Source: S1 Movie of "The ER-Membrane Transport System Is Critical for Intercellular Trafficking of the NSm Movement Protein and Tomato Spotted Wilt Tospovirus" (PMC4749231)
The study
The authors ask which host transport systems (ER membrane, ER-to-Golgi secretion, microfilaments, myosin motors, microtubules) a plant virus, Tomato spotted wilt tospovirus, and its movement protein NSm use to pass from cell to cell. They use live confocal imaging, drugs, mutants and biochemistry in Nicotiana benthamiana and Arabidopsis leaves.

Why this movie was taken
It is a check of a drug treatment used in the myosin tests; no virus or NSm is mentioned for this movie. N. benthamiana leaves were agroinfiltrated to express Man49-GFP (green), a marker of Golgi bodies. At 33 h they were infiltrated with PBS buffer (left panel, labelled +Buffer) or 100 mM BDM (2,3-butanedione monoxime), a myosin inhibitor (right panel, labelled +BDM). Time-lapse confocal images were captured 6 h after the start of treatment. The panels show different leaf areas. Scale bar 10 µm in each. Frame interval and total duration are not stated, and no clock is visible in the frames supplied.

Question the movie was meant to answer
How do Golgi bodies behave over time in leaf cells given BDM, compared with cells given buffer?

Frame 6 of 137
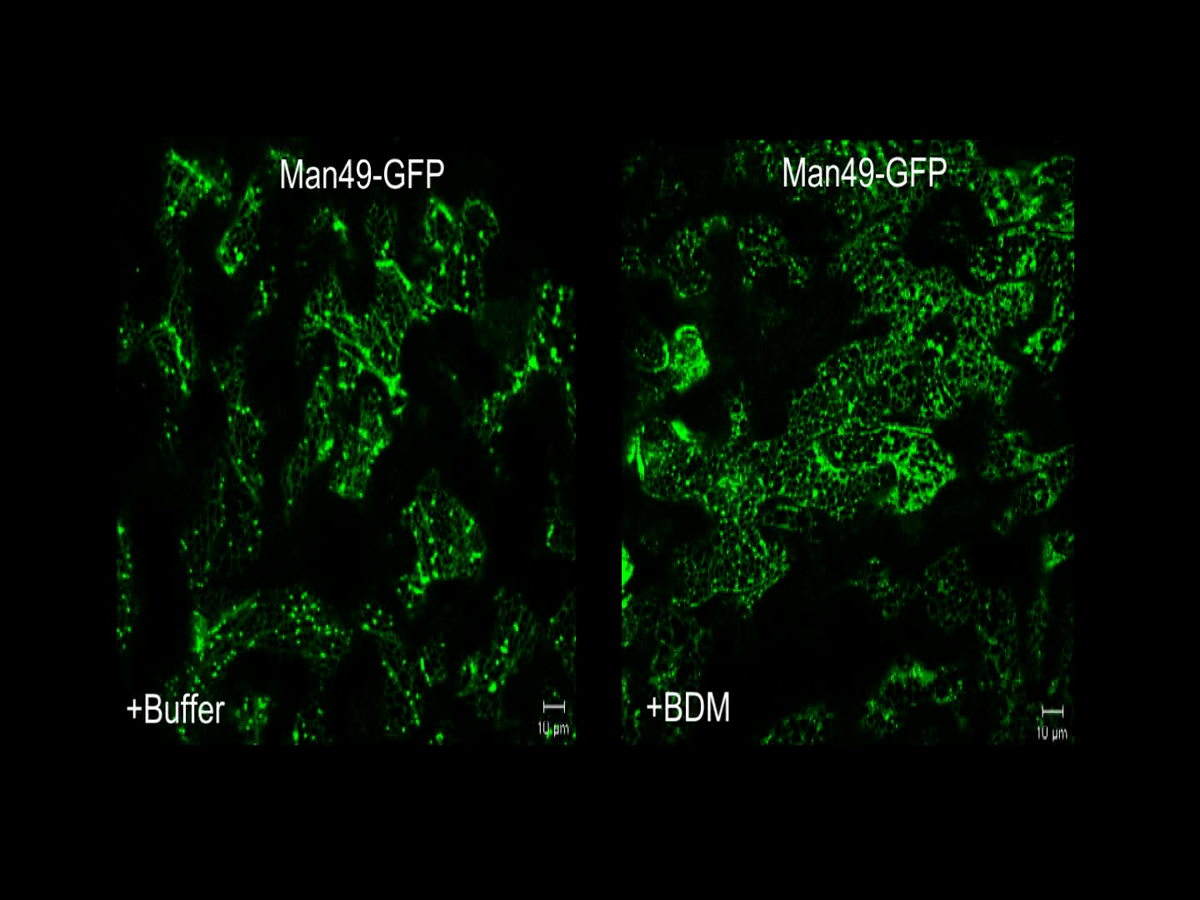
These are probably leaf epidermal pavement cells, in which a large vacuole presses the cytoplasm into a thin layer against the wall. Man49-GFP carries a mannosidase targeting sequence that sends it through the ER to the Golgi, and here it marks both: bright Golgi bodies dot a fainter net of ER tubules, probably because some of the marker is still being made, or is cycling back, in the ER. In plant cells generally, Golgi bodies are numerous, separate stacks that stay close to the ER while class XI myosins, pulling along actin filaments, drive their travel and the streaming and remodelling of the ER. BDM should block that pull, although its specificity in plants is disputed, so the test is whether Golgi bodies stop moving.

After about 6 h of treatment, the buffer cells keep distinct Golgi bodies on an open ER mesh, with thick strands crossing some cells that may follow actin bundles. The BDM cells also keep a connected ER, but it forms a denser mesh of small, rounded polygons, with many small puncta at or near its junctions, so Golgi bodies are harder to tell from ER nodes. That fits reduced ER remodelling, but different leaf areas, expression level or focal depth could contribute. One frame cannot show motility.

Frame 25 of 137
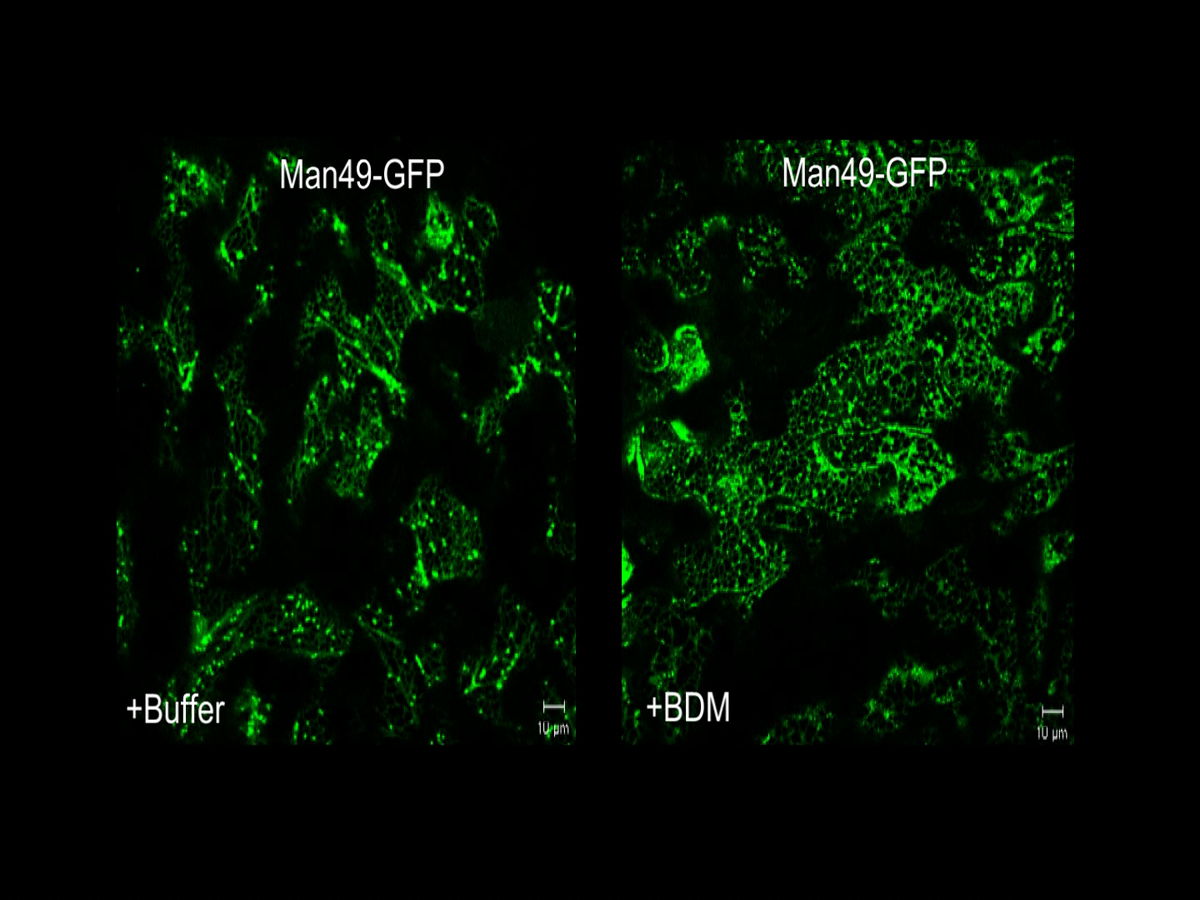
In the buffer cells, Golgi bodies and ER are being carried and reshaped together, as expected while actomyosin transport is working. Most Golgi bodies shift by only about 1 µm from one captured image to the next, but the shifts add up: by frame 25 only about four in ten bright puncta still have one within 1 µm of their old place, and the ER polygons beneath them have been redrawn. Some strands stay in place while their contents shift, as if they were lasting tracks, probably actin bundles. In one small cell region, ER-rich cytoplasm with dark gaps builds up from about frame 15, either streaming in or rising into focus; the gaps may be unlabelled organelles.

In the BDM cells, nearly nine in ten puncta and most polygons keep their positions over the same span, with only slight local change. This strengthens the earlier suggestion of reduced ER remodelling: Golgi and ER are both nearly arrested, consistent with loss of myosin pull. The ER remains connected, so it has not simply broken up, but general toxicity or energy loss from 100 mM BDM could also stop movement (in isolated heart muscle cells BDM also inhibits mitochondrial respiration [PMC4760411]), and a different frame interval between panels would affect the comparison.

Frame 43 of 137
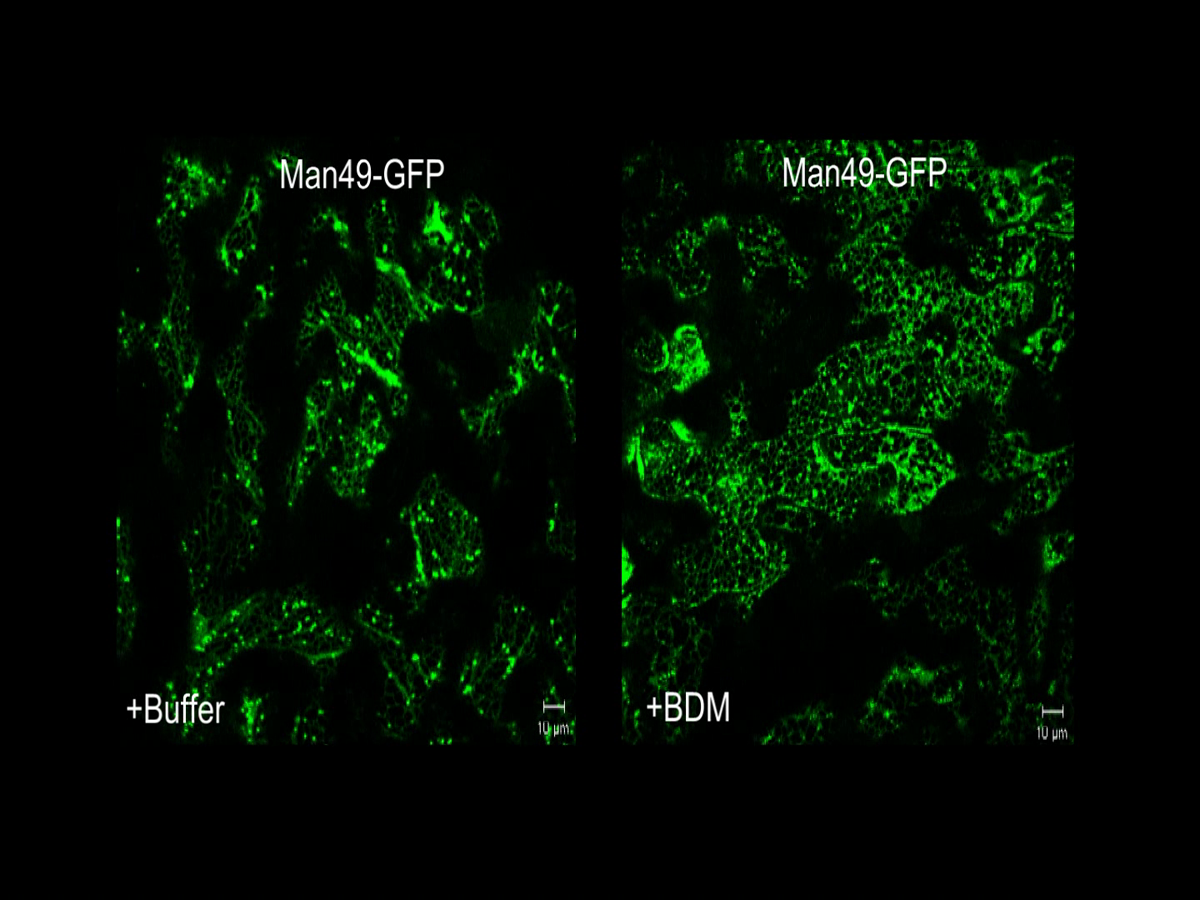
In the buffer cells, the endomembrane system keeps flowing, and ER membrane is now being gathered into thick strands as well as redrawn as mesh. Along the long strand crossing the central cell, a dense band that began mostly at one end spreads back along the same line and broadens by frames 40 to 43, while Golgi bodies in the surrounding cytoplasm keep changing places. A lasting actin bundle probably guides this membrane, with myosins or the streaming they drive supplying the movement. The ER-rich cytoplasm noted earlier loses its dark gaps by about frame 34 and condenses into a compact, branched mass. Unlabelled organelles may have moved away as membrane packed together, though a strand shifting through the focal plane could look similar.

The BDM cells still hold nearly the same polygons and puncta, so their arrest is sustained rather than a brief pause. Both Golgi and ER remain stalled, but this cannot separate myosin inhibition from a wider loss of cell activity.

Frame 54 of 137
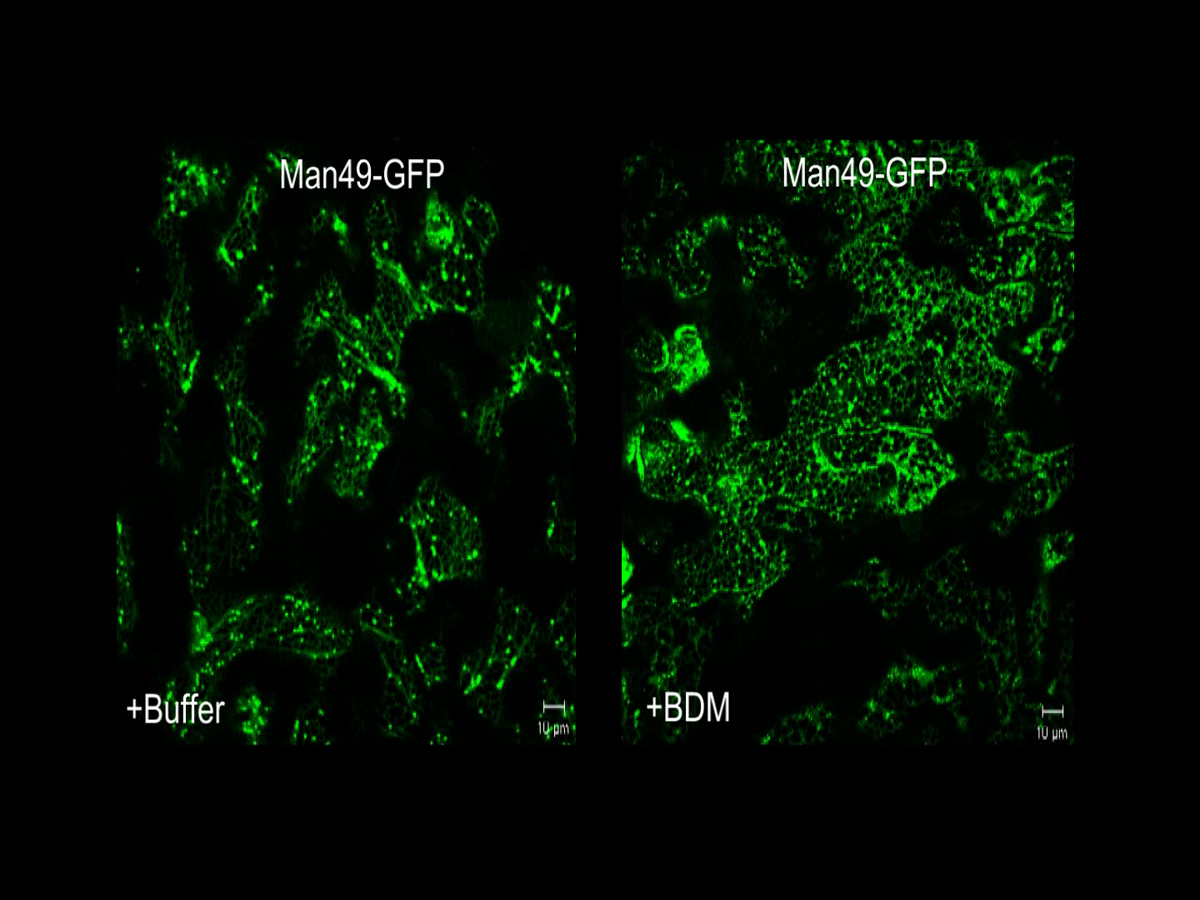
In the buffer cells, the actomyosin system keeps ER membrane packed in its strands while Golgi bodies go on moving. From frame 44 to 52 the band along the central strand stays long and dense, the compact mass above it settles into a bar with a stalk, and the load lining one margin of the rounded cell region shifts farther along that margin. More than half of the Golgi bodies leave their places. A lasting track, probably bundled actin, would hold such membrane while its contents move on.

The thinner, threaded band and the rounded mass with dark gaps at frames 53 and 54 are not a release of this membrane: the buffer image there repeats that of frames 28 and 29. The condensation has therefore not been seen to reverse.

The BDM panel is not repeated at this step, and its cells keep almost the same polygons and puncta, so Golgi and ER remain stalled together.

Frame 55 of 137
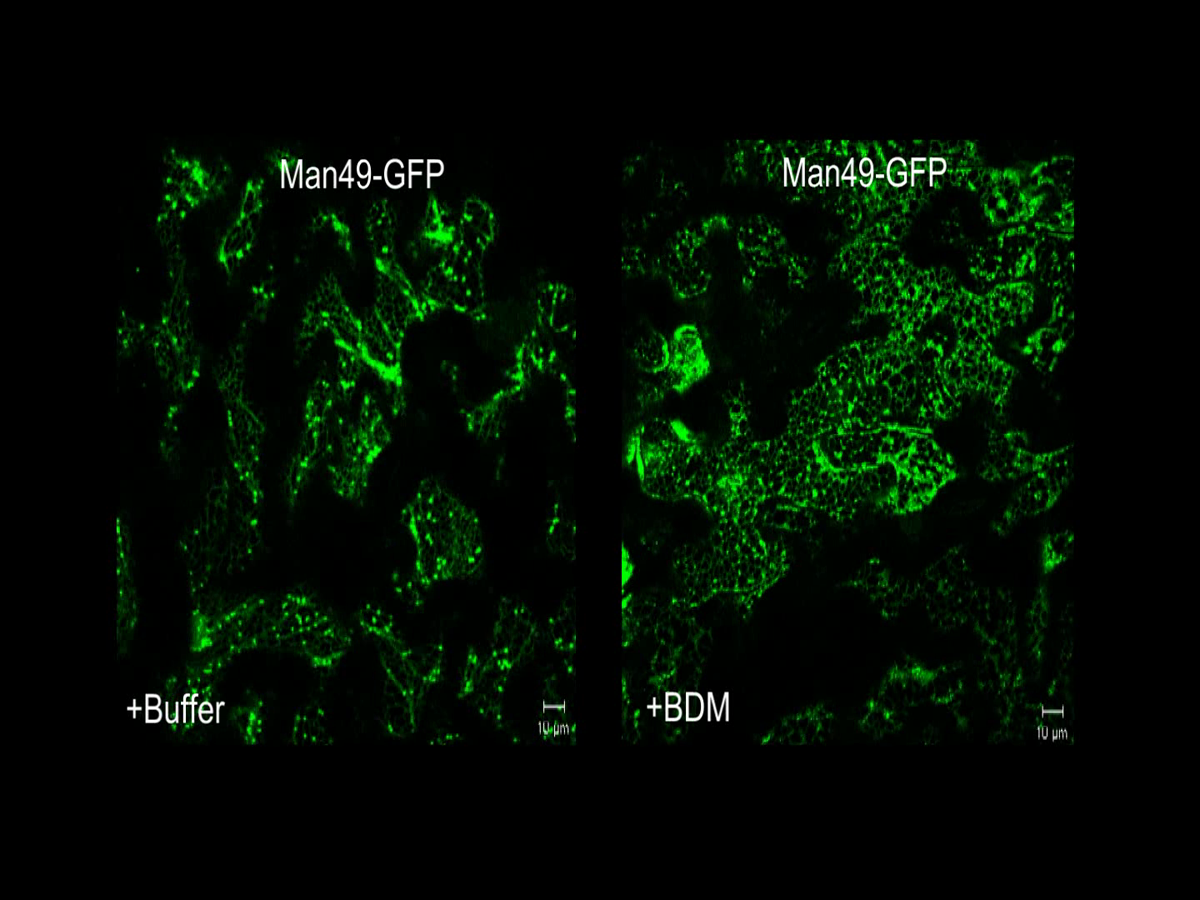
In the buffer cells, ER membrane is still held as a dense load on the central strand, and frame 55 picks up the series left at frame 52. The apparent collapse of the rounded mass and merging of the threads between frames 54 and 55 only marks the return from a repeated earlier image. Measured against frame 52, the band has grown heavier toward the cell margin, the barred, compact mass keeps its form, and the load along one margin of the rounded cell region has moved farther along it. About half of the Golgi bodies have left their places, somewhat more change than one captured image usually brings. The strands keep their lines while their contents shift, which again suggests lasting tracks, probably actin.

Nothing here shows repeated gathering and release, since one load simply persists and slowly changes.

The BDM cells keep about nine in ten of their puncta, and their polygons, from frame 52 to 55, so Golgi and ER remain stalled while their buffer counterparts rearrange.

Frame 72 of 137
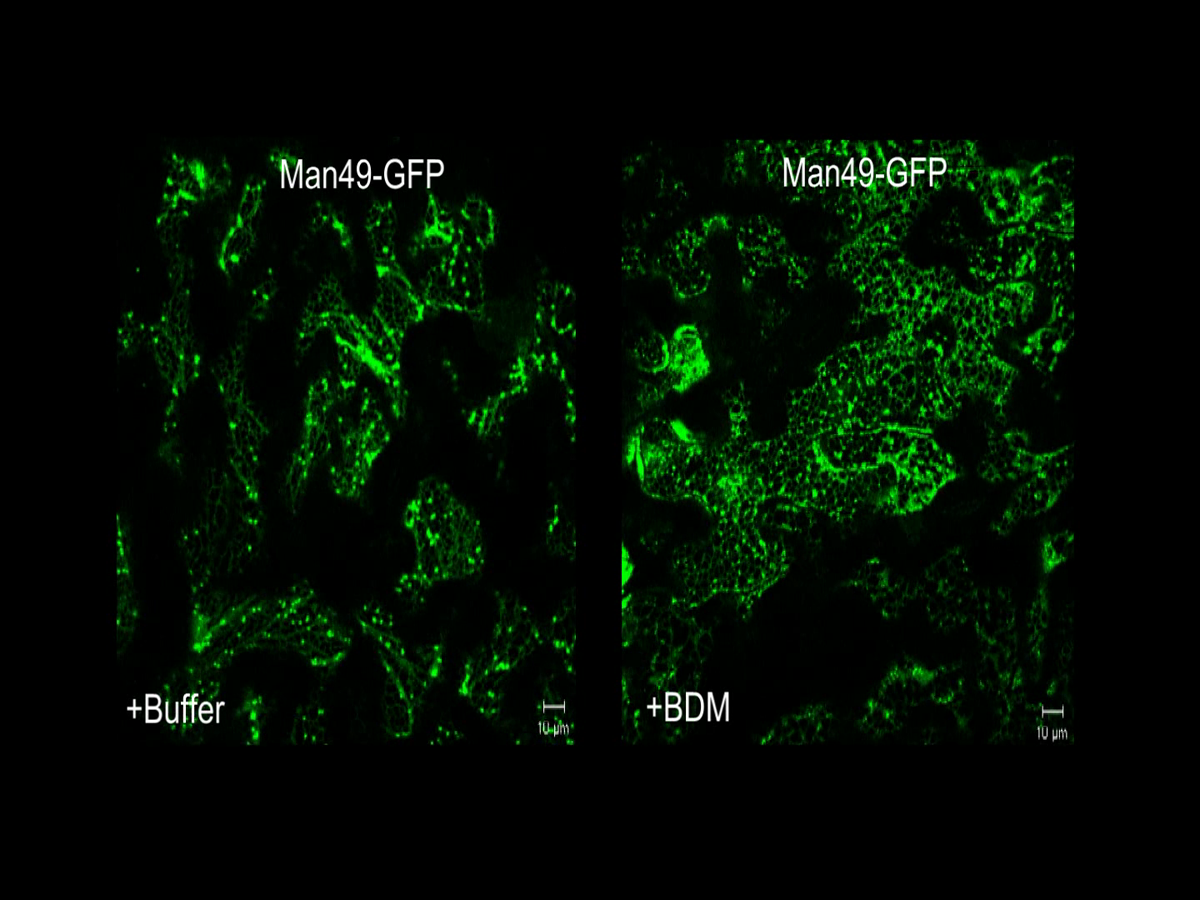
In the buffer cells, the actomyosin system shifts a load of ER membrane along the central strand while the track itself stays put. At frame 55 the dense band is heaviest where the strand meets the cell margin. From about frame 63 the bulk lies farther back along the same line, and by frame 72 the marginal end has thinned while the middle is broad and flanked by parallel threads, with the centre of the load about 5 µm farther from the margin. A shared direction suggests bulk flow or processive pull along bundled actin, although neither actin nor myosin is labelled. The branched mass loosens slightly, and Golgi bodies in nearby cells change places over a mesh that is redrawn more gently.

Each captured image in this run is new and follows smoothly from the last, so this is real movement in order: the band that grew earlier is now being drawn back from the margin.

The BDM cells keep nearly nine in ten puncta across the run, and their polygons, so Golgi and ER remain stalled.

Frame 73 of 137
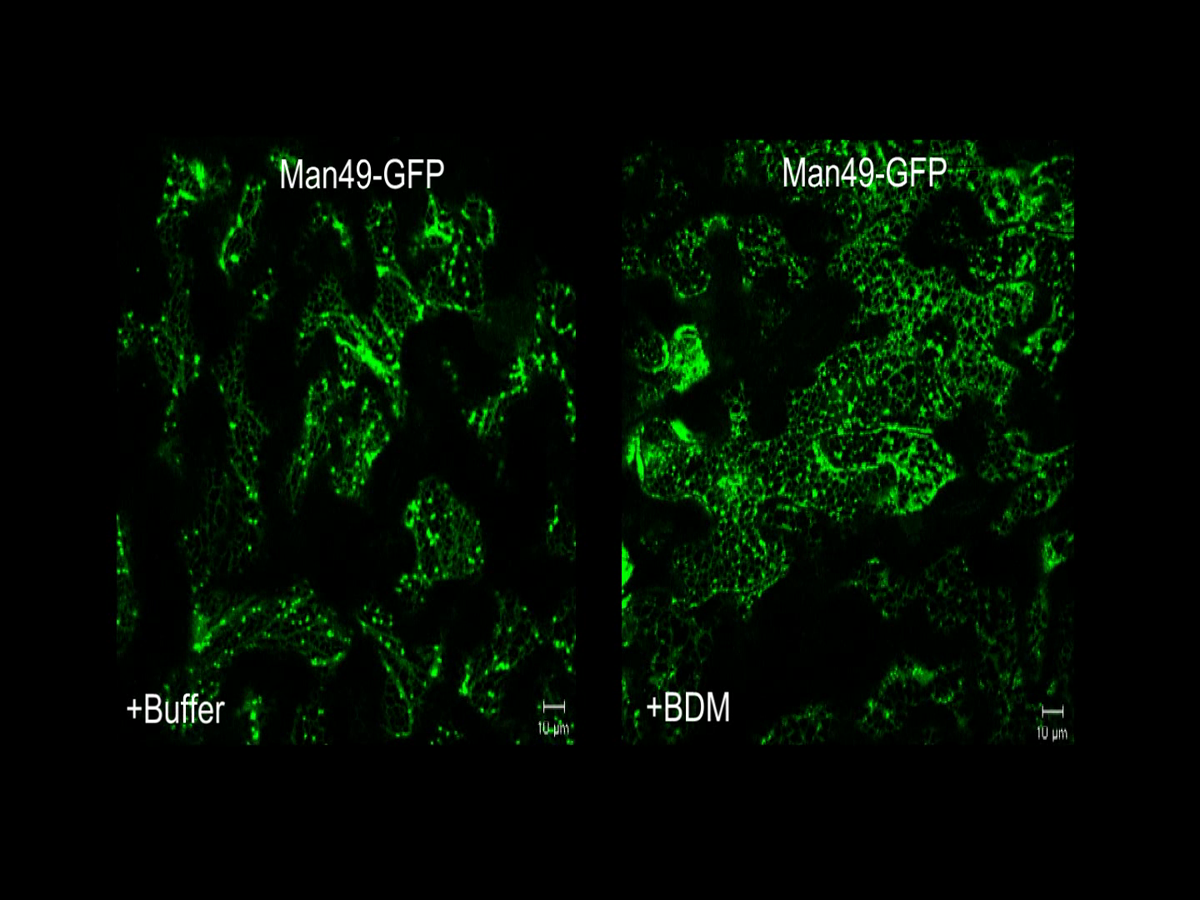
Neither set of cells visibly changed over this single step. In the buffer cells, the Golgi bodies, the ER mesh and the broad load of membrane along the central strand all keep their frame 72 arrangement. This is no sign that actomyosin transport has paused, because the step may be too short to show movement or the same captured image may be held.

In the BDM cells, the small ER polygons, the puncta at or near their junctions and the paired strands beside the rounded, membrane-rich region also match frame 72, with no difference beyond slight changes in sharpness. Because the buffer cells are equally still here, this step adds nothing to the case for drug-induced arrest. That case rests on the longer spans, in which buffer Golgi bodies and ER rearranged while those in BDM stayed in place.

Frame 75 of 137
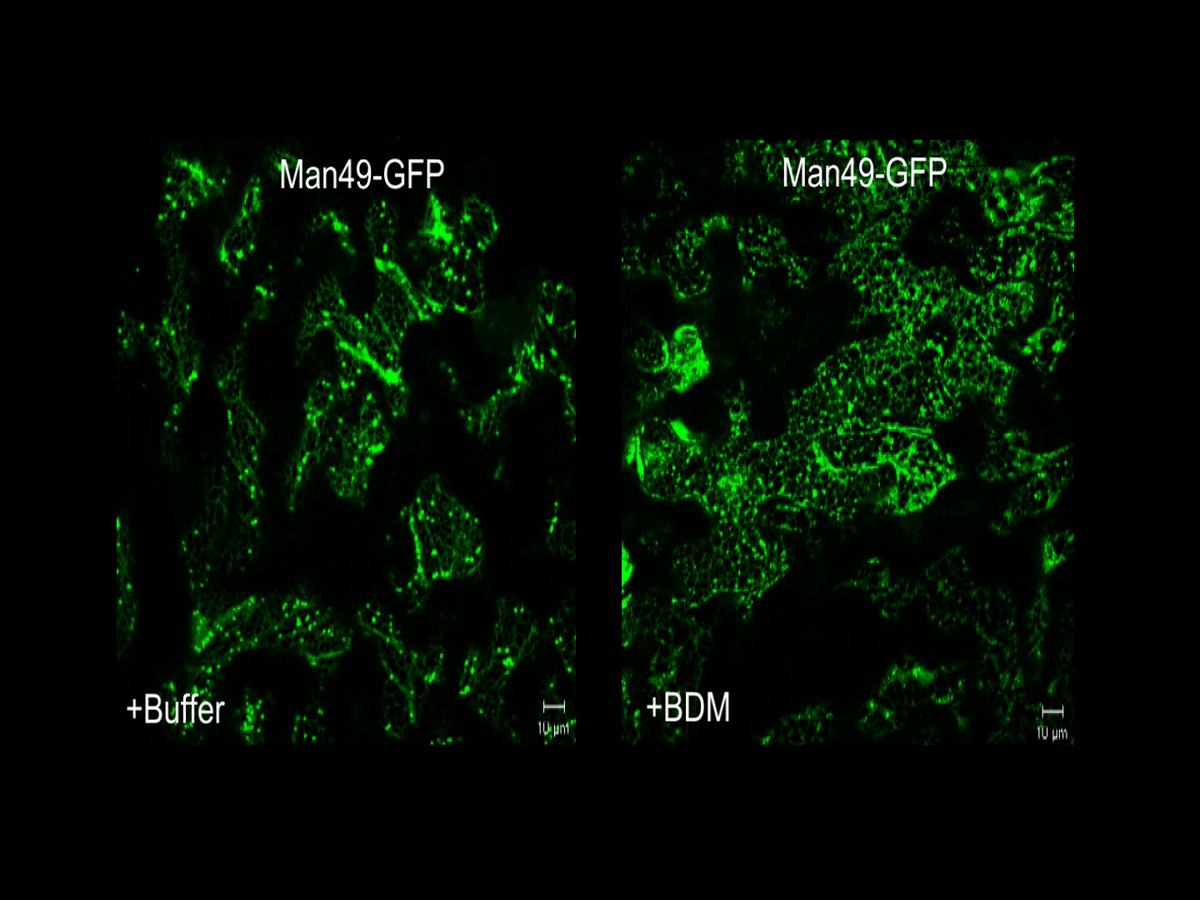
Neither set of cells can be read as having moved at this step. In the buffer cells, the image at frame 75 is the one already shown at frames 47 to 49: the load on the central strand is back as a compact band that is heaviest near the cell margin, the branched mass is compact, and a thin strand replaces the cluster of Golgi bodies at one margin of the rounded cell region. Every cell returns to its earlier layout together, which independently streaming cells would not do. The membrane has therefore not travelled back toward the margin, and the drawing back seen by frame 72 still stands.

In the BDM cells, the polygons and puncta also look unchanged, but this panel repeats its own earlier image, from frames 61 to 63. It adds nothing to the case for Golgi and ER arrest.

